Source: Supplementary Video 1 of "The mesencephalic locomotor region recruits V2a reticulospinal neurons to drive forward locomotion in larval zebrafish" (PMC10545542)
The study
The authors look in larval zebrafish for the mesencephalic locomotor region (MLR), a brain stem area involved in locomotion in other vertebrates. They stimulate different brain sites with a fine tungsten microelectrode, record behaviour, and study the neurons downstream.

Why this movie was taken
It compares behaviour during stimulation at two kinds of site. Left panel: electrode in the MLR locus. Right panel: electrode outside it. Both labels give 10 Hz, 1 µA, 4 s; the methods describe 2-ms pulses. Larvae (6-7 days old, unpigmented mitfa mutants) have the head held in agarose and the tail free. The grey image is infrared light (890 nm, from the side) filmed from below; no fluorescent marker is reported. Filmed at 300 frames per second, played 4 times slower. No clock or scale bar is visible in the frames supplied. Whether both panels show the same larva, and the exact transgenic line, are not stated.

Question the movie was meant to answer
What does the tail do during stimulation at each site, and does it differ between the two?

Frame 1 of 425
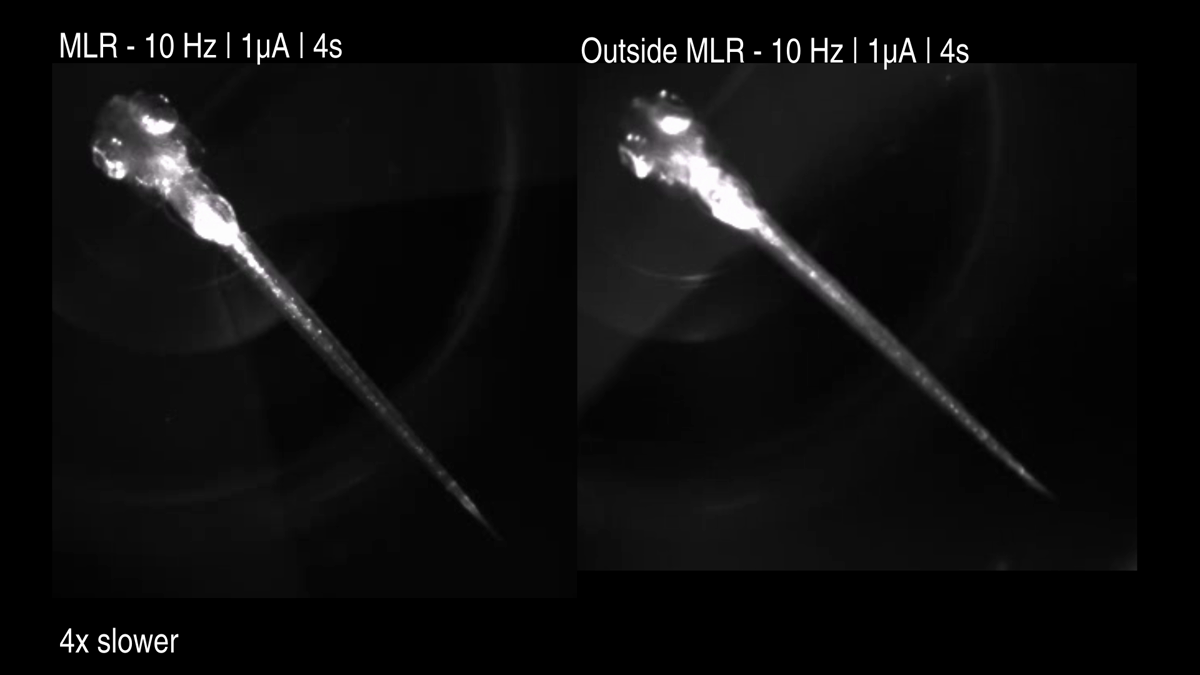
The system is the larval zebrafish's swimming pathway, running from brain stem to tail. In other vertebrates, MLR neurons do not drive muscle directly. They excite reticulospinal neurons in the hindbrain, whose axons descend the spinal cord and recruit its locomotor circuits. In zebrafish, excitatory interneurons such as the V2a cells drive motor neurons on each side, while commissural inhibition silences the opposite side, so left and right axial muscles contract in turn and a bend travels toward the tail tip. Larvae normally swim this way in short bouts separated by rest.

The experiment injects the same weak pulse train at two brain sites, asking whether entry at the MLR locus engages this pathway in a way that current elsewhere does not. With the head held in agarose, the free tail serves as the readout of spinal motor output.

Both larvae now appear to be at rest: each trunk and tail lies straight in line with the head, with no bend toward either side, so neither side's muscle is visibly shortening more than the other. This gives a matched postural baseline. One still frame cannot show whether pulses have begun, and subthreshold activity in the brain or cord would not show in tail posture.

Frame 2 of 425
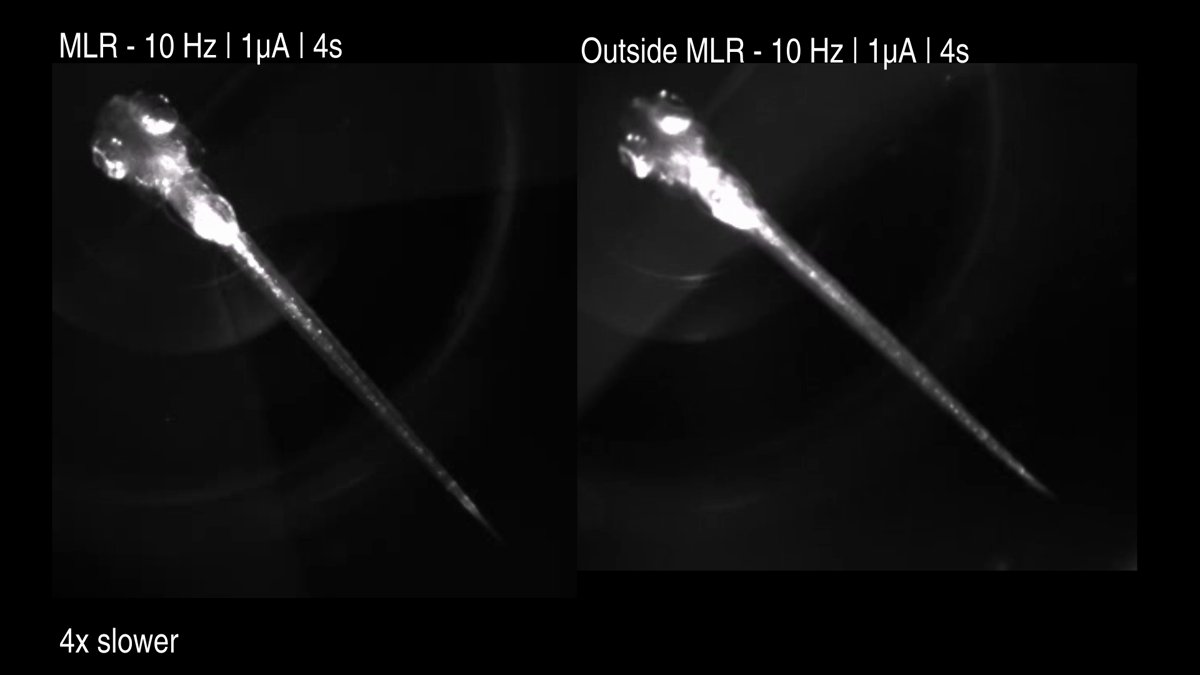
Both larvae stay at rest. Neither tail visibly bends between these frames, and in the larva stimulated outside the MLR the spots along the trunk hold their positions right down the tail, so no bend is travelling along the body. This adds to the earlier still: a tail caught passing through the midline during a swim cycle would probably have shifted by now, so the straight posture looks like real quiet, with no visible rhythmic drive from the spinal cord to the axial muscles.

The interval is probably only a few to about ten milliseconds of real time, depending on how frames were sampled, whereas pulses at 10 Hz come 100 ms apart. It may therefore contain no pulse at all. Even if stimulation has begun, descending neurons may need input from several pulses to reach threshold. The quiet therefore does not yet distinguish the two sites.

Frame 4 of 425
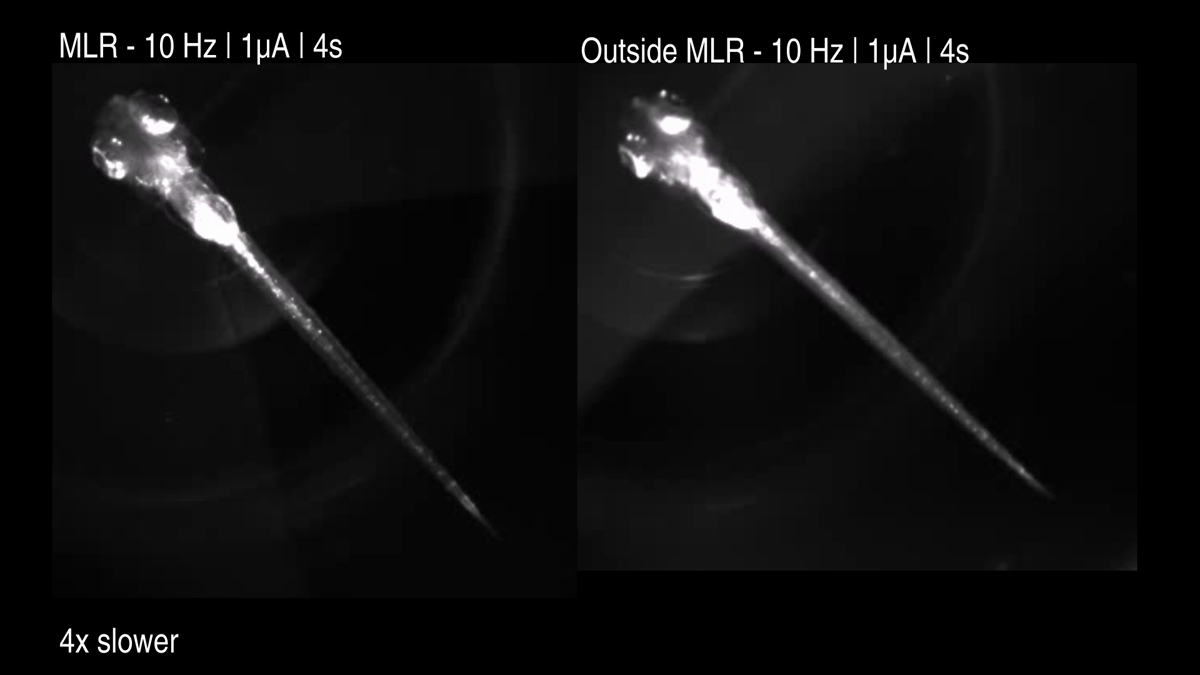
Both larvae remain at rest, with the axial muscles producing no visible bend on either side. In the larva stimulated outside the MLR, the spots along the trunk and tail keep their positions through the interval. The tail of the MLR larva likewise stays in line out to its tip.

This strengthens the reading of true quiet. Larval zebrafish typically beat the tail at about 20-40 Hz in slow swimming, so one cycle lasts some 25-50 ms. The frames so far probably span 10-30 ms, a substantial part of such a cycle, and an active spinal rhythm should have swung the tail tip sideways by now.

The span is still shorter than the 100 ms between pulses, so at most one pulse is likely to have arrived, and none may have. The shared stillness is therefore a baseline, not yet evidence that either site fails to recruit the descending pathway.

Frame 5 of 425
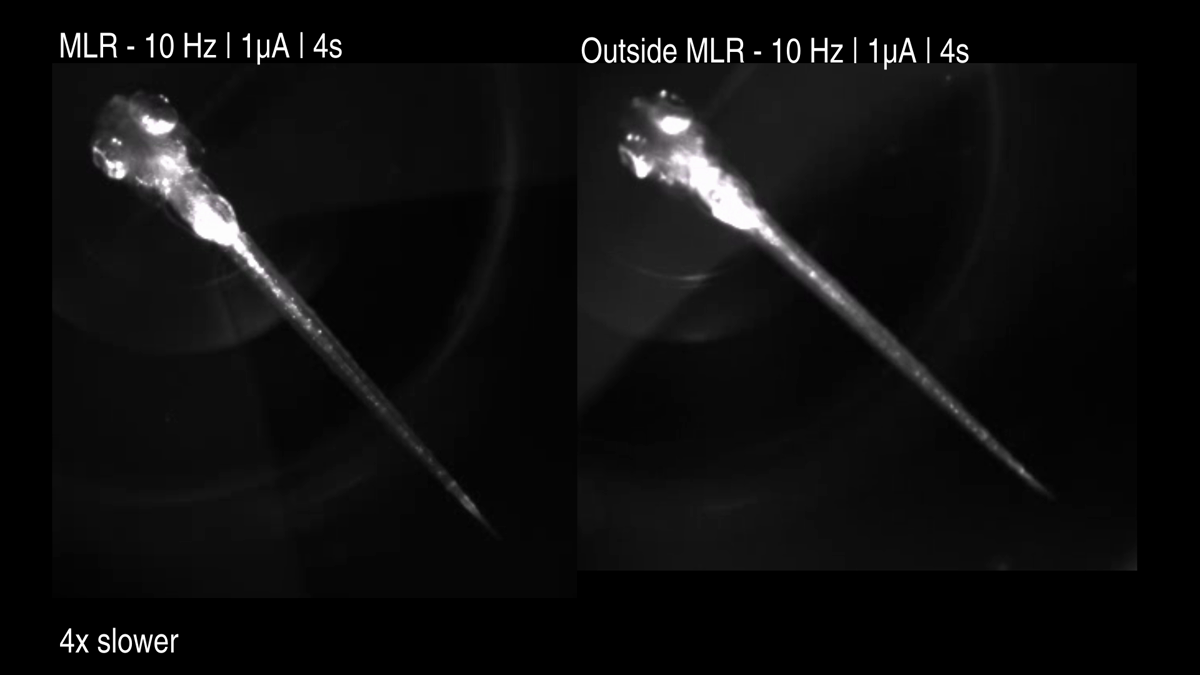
Neither larva has begun to swim: the axial muscles still produce no visible bend, and in the larva stimulated outside the MLR the trunk spots and tail tip keep their places.

If the clip covers the whole 4 s train, its 425 frames must be roughly 10 ms apart, putting the record so far at about 40 ms. That is about one full cycle of slow swimming, so an ongoing rhythm should have carried the tail to both sides by now. The spinal circuits on both sides are therefore probably not driving the muscles strongly enough to move the tail, though weak or balanced activity would not show.

At 10 Hz this span still holds one pulse at most, and the frames do not mark when the train starts. The two sites remain indistinguishable in their effect on the tail.

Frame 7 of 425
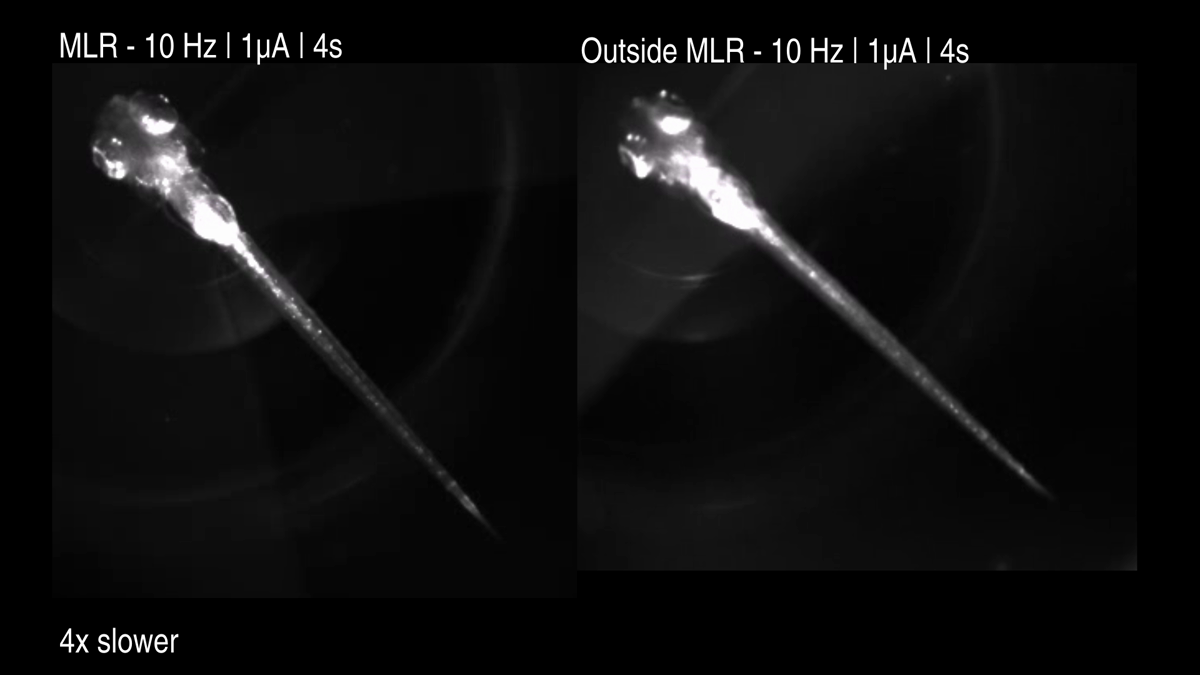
Both larvae are still at rest: each tail stays straight to its tip, and in the larva stimulated outside the MLR the trunk spots keep their places. The axial muscles are therefore still not receiving enough one-sided drive to bend the body. On the earlier timing estimate, about 60 ms have now passed.

The quiet also shows no startle-like response. In zebrafish, a spike in the Mauthner cell, a giant reticulospinal neuron, bends the whole body within about 10 ms, and no such bend appears in either larva. If a pulse has already arrived, it did not fire this fast escape pathway. In other vertebrates, MLR stimulation usually starts locomotion only after a delay, as excitation builds up in reticulospinal neurons over successive pulses, so early stillness would be compatible with an effective site. Pulse times are not marked, so the two sites cannot yet be told apart.

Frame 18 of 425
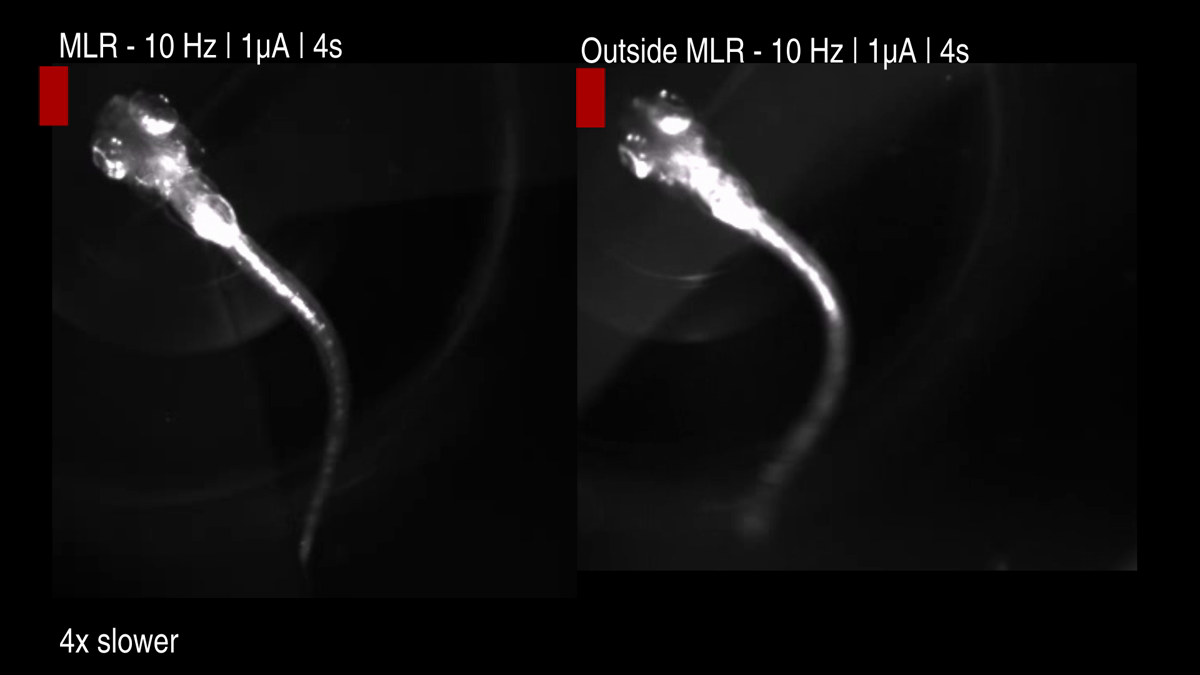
Stimulation has apparently begun, and both larvae answer with a strong bend to the same side in the image. Each tail stays straight until the marker, probably signalling stimulation, appears; in that same frame the trunk is already curving while the tail tip lags. One frame later the bend has deepened along the tail, more so in the larva stimulated outside the MLR, whose tail tip blurs. Axial muscle on the inside of the curve is probably shortening hard while the opposite side is inhibited.

Onset within roughly 10 ms of the marker leaves no time for excitation to build over several pulses. The first pulse probably excites reticulospinal neurons or their axons almost directly, perhaps including the Mauthner cell, though the tail cannot identify them.

The earlier stillness was most likely pre-stimulus, so it said nothing about thresholds or escape-cell firing. One bend is not yet swimming; whether alternation follows is what could separate the sites.

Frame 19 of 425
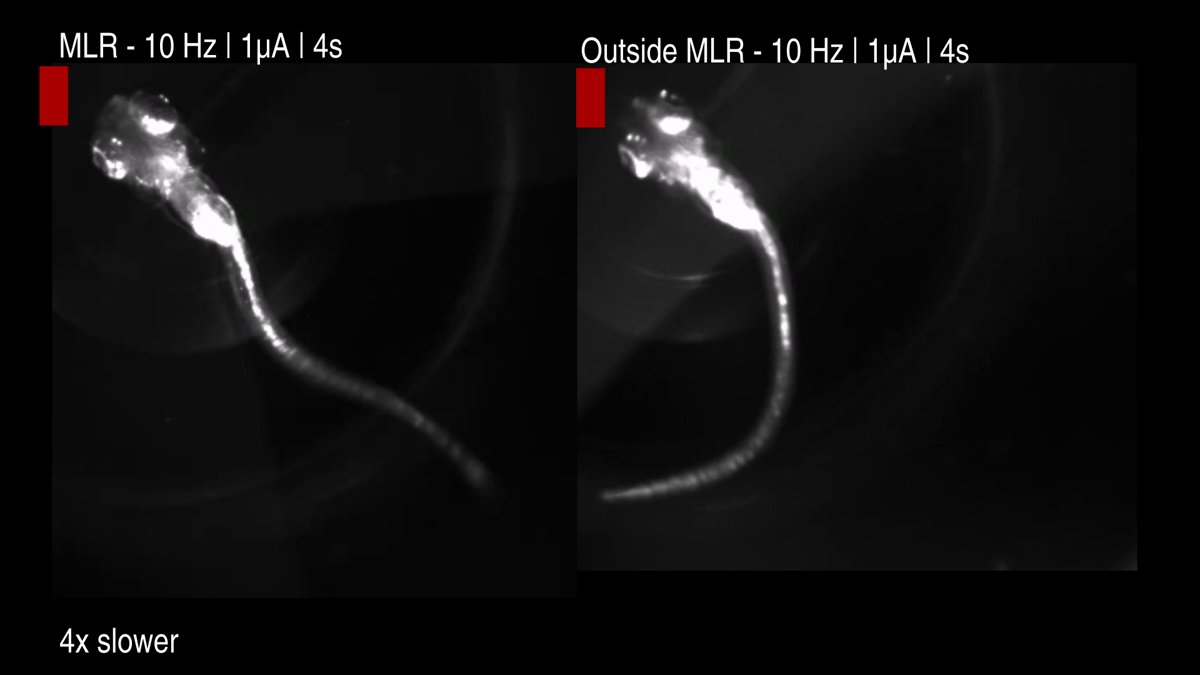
The two larvae now diverge. In the MLR larva, the spinal cord has gone from a single bend to a travelling wave. The first bend has moved toward the tail tip, the mid-body curves the other way behind it, and the trunk just behind the swim bladder bends again toward the first side. Axial muscles on opposite sides are therefore active at different levels of the body at once, as in swimming. On the earlier timing estimate this took about 10 ms, far less than the 100 ms between pulses. The alternation therefore cannot follow the pulses one by one, and probably comes from the cord's own circuits, through V2a excitation and commissural inhibition.

In the larva stimulated outside the MLR, the same-sided bend keeps deepening into a large C, with the tail tip swept round and no counter-bend visible. Strong, one-sided motor drive, as in an escape or sharp turn, would produce this, but a reversal could still follow.

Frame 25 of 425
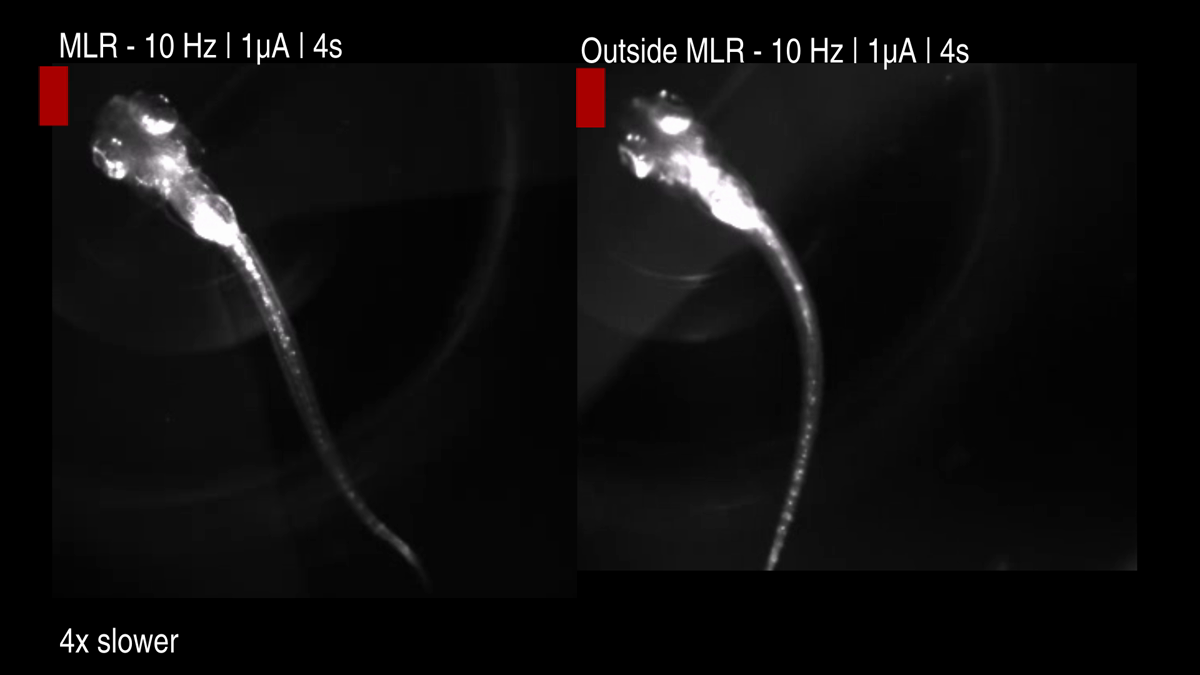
The spinal cord of the MLR larva completes one fast left-right cycle and then slows. Its tail sweeps to the side opposite the first bend and curves back to the first side, about 40 ms after the first bend on the earlier timing estimate (25 Hz, within the range of slow swimming). The next swing is slower and incomplete. The tail moves only part of the way back, so trunk and mid-tail stay tilted some 15-20 degrees to the first side while the tip makes a slight counter-curve. Only one pulse has probably arrived, so the alternation very likely arises in spinal circuits. Muscle on the first side seems to keep the upper hand as the beat slows, perhaps because excitation from the first pulse is fading, though passive recoil may shape the small movements near the tip.

In the larva stimulated outside the MLR, the large C unwinds quickly, then the trunk drifts slowly toward rest while staying curved to the first side. The tail briefly shows a faint reverse curve but never swings across the midline. This suggests one-sided contraction followed by recoil and lingering same-side tone, rather than rhythmic alternation. Later pulses must show whether this difference repeats.

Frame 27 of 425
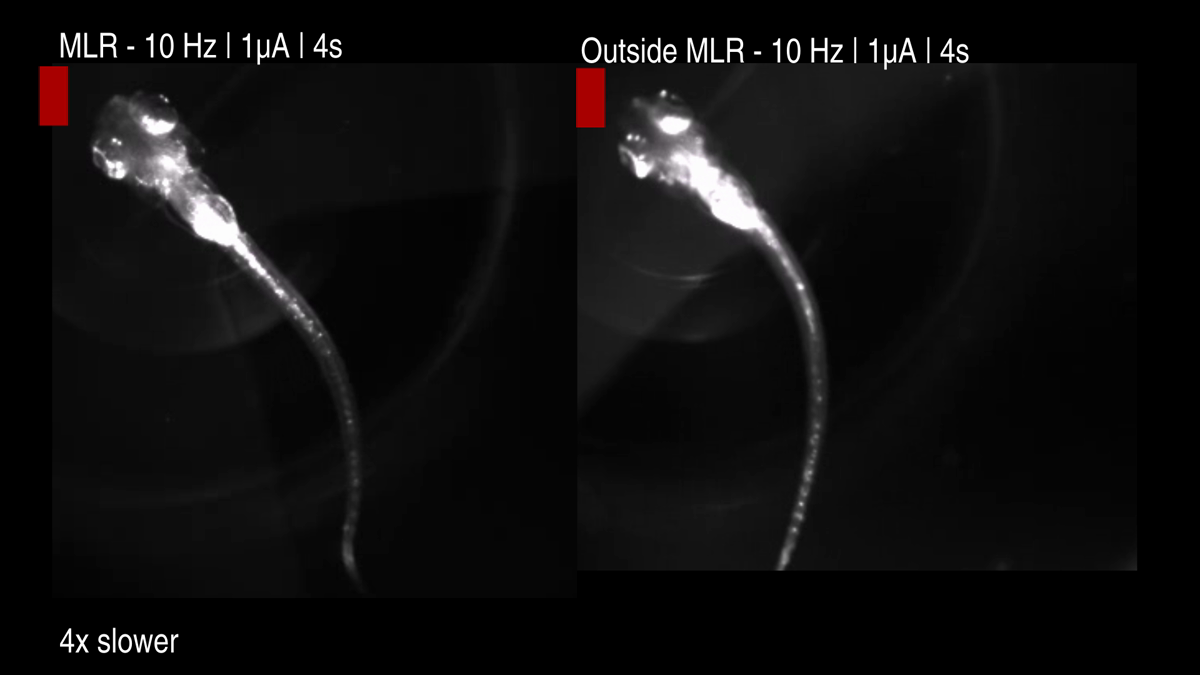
The spinal cord of the MLR larva produces a new bend to the first side. The tail barely moves at first, still tilted to that side with a slight counter-curve at the tip. Roughly 10 ms later the mid-tail is strongly curved toward the first side, while the trunk in front of it has straightened and the tip still trails. Such an abrupt rise points to renewed muscle contraction rather than recoil, and the straightening trunk ahead of the bend fits a wave moving tailward. It comes about 100 ms after the stimulation marker appeared on the earlier timing estimate, so the second pulse may have re-excited the descending pathway. It also comes about 50-60 ms after the last bend to this side, and movement slowed without ceasing, so the next cycle of the spinal rhythm explains it as well. This one bend cannot separate the two.

The larva stimulated outside the MLR shows no matching second bend. Its tail keeps drifting slowly toward the midline, still curved to the first side, as lingering muscle tone subsides. If the second pulse has reached it too, its motor pathway may be less responsive after the first large contraction, or the response may be slightly later.

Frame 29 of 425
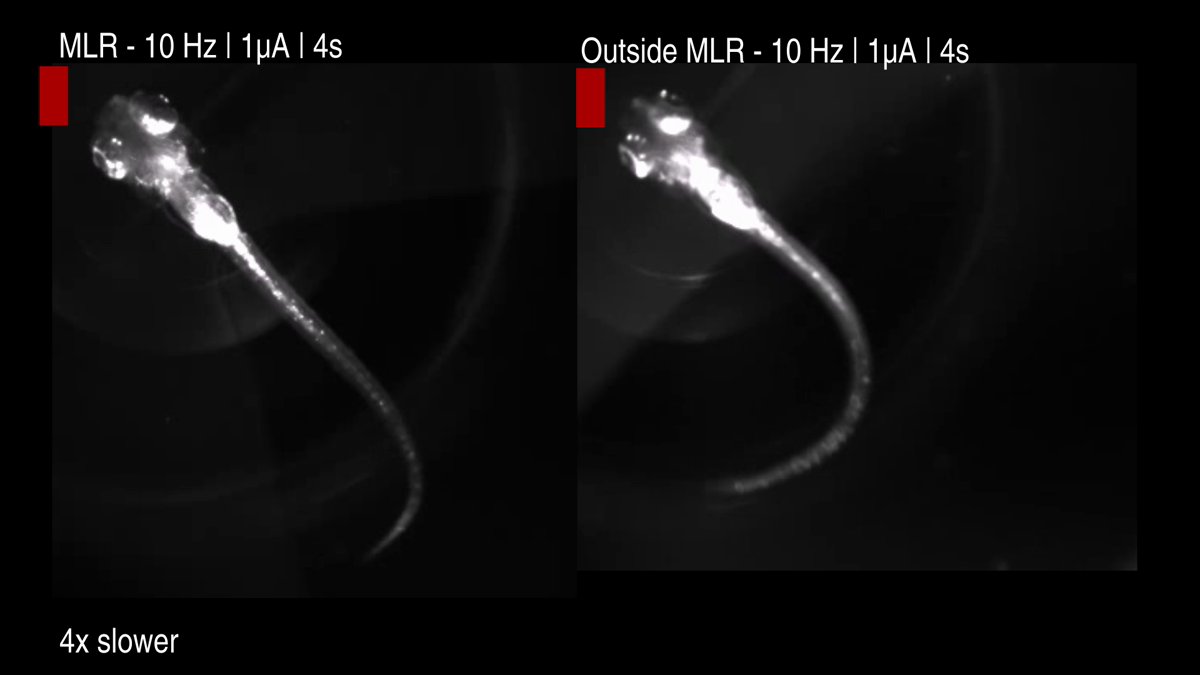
The motor pathway of the larva stimulated outside the MLR now fires a second one-sided contraction. Within roughly 10 ms its slow drift gives way to a deep C toward the same side as before, bending first a little behind the swim bladder, then farther back as the tail tip sweeps round. This corrects my last note: the response was slightly later, not weakened. Its return about 100 ms after the first C suggests that each pulse evokes its own contraction, probably by briefly exciting descending neurons or axons that favour one side. No counter-bend is visible yet.

In the MLR larva, the bend to the first side travels down the tail as a wave. The trunk stays straight behind it, the curve moves into the rear of the tail, and the tip flips from its small counter-curve to the bend side. This fits spinal motor pools activated from head to tail, with body mechanics also carrying the wave. The straight trunk could reflect early opposite-side contraction or relaxation; a clear reversal would show that alternation is continuing.

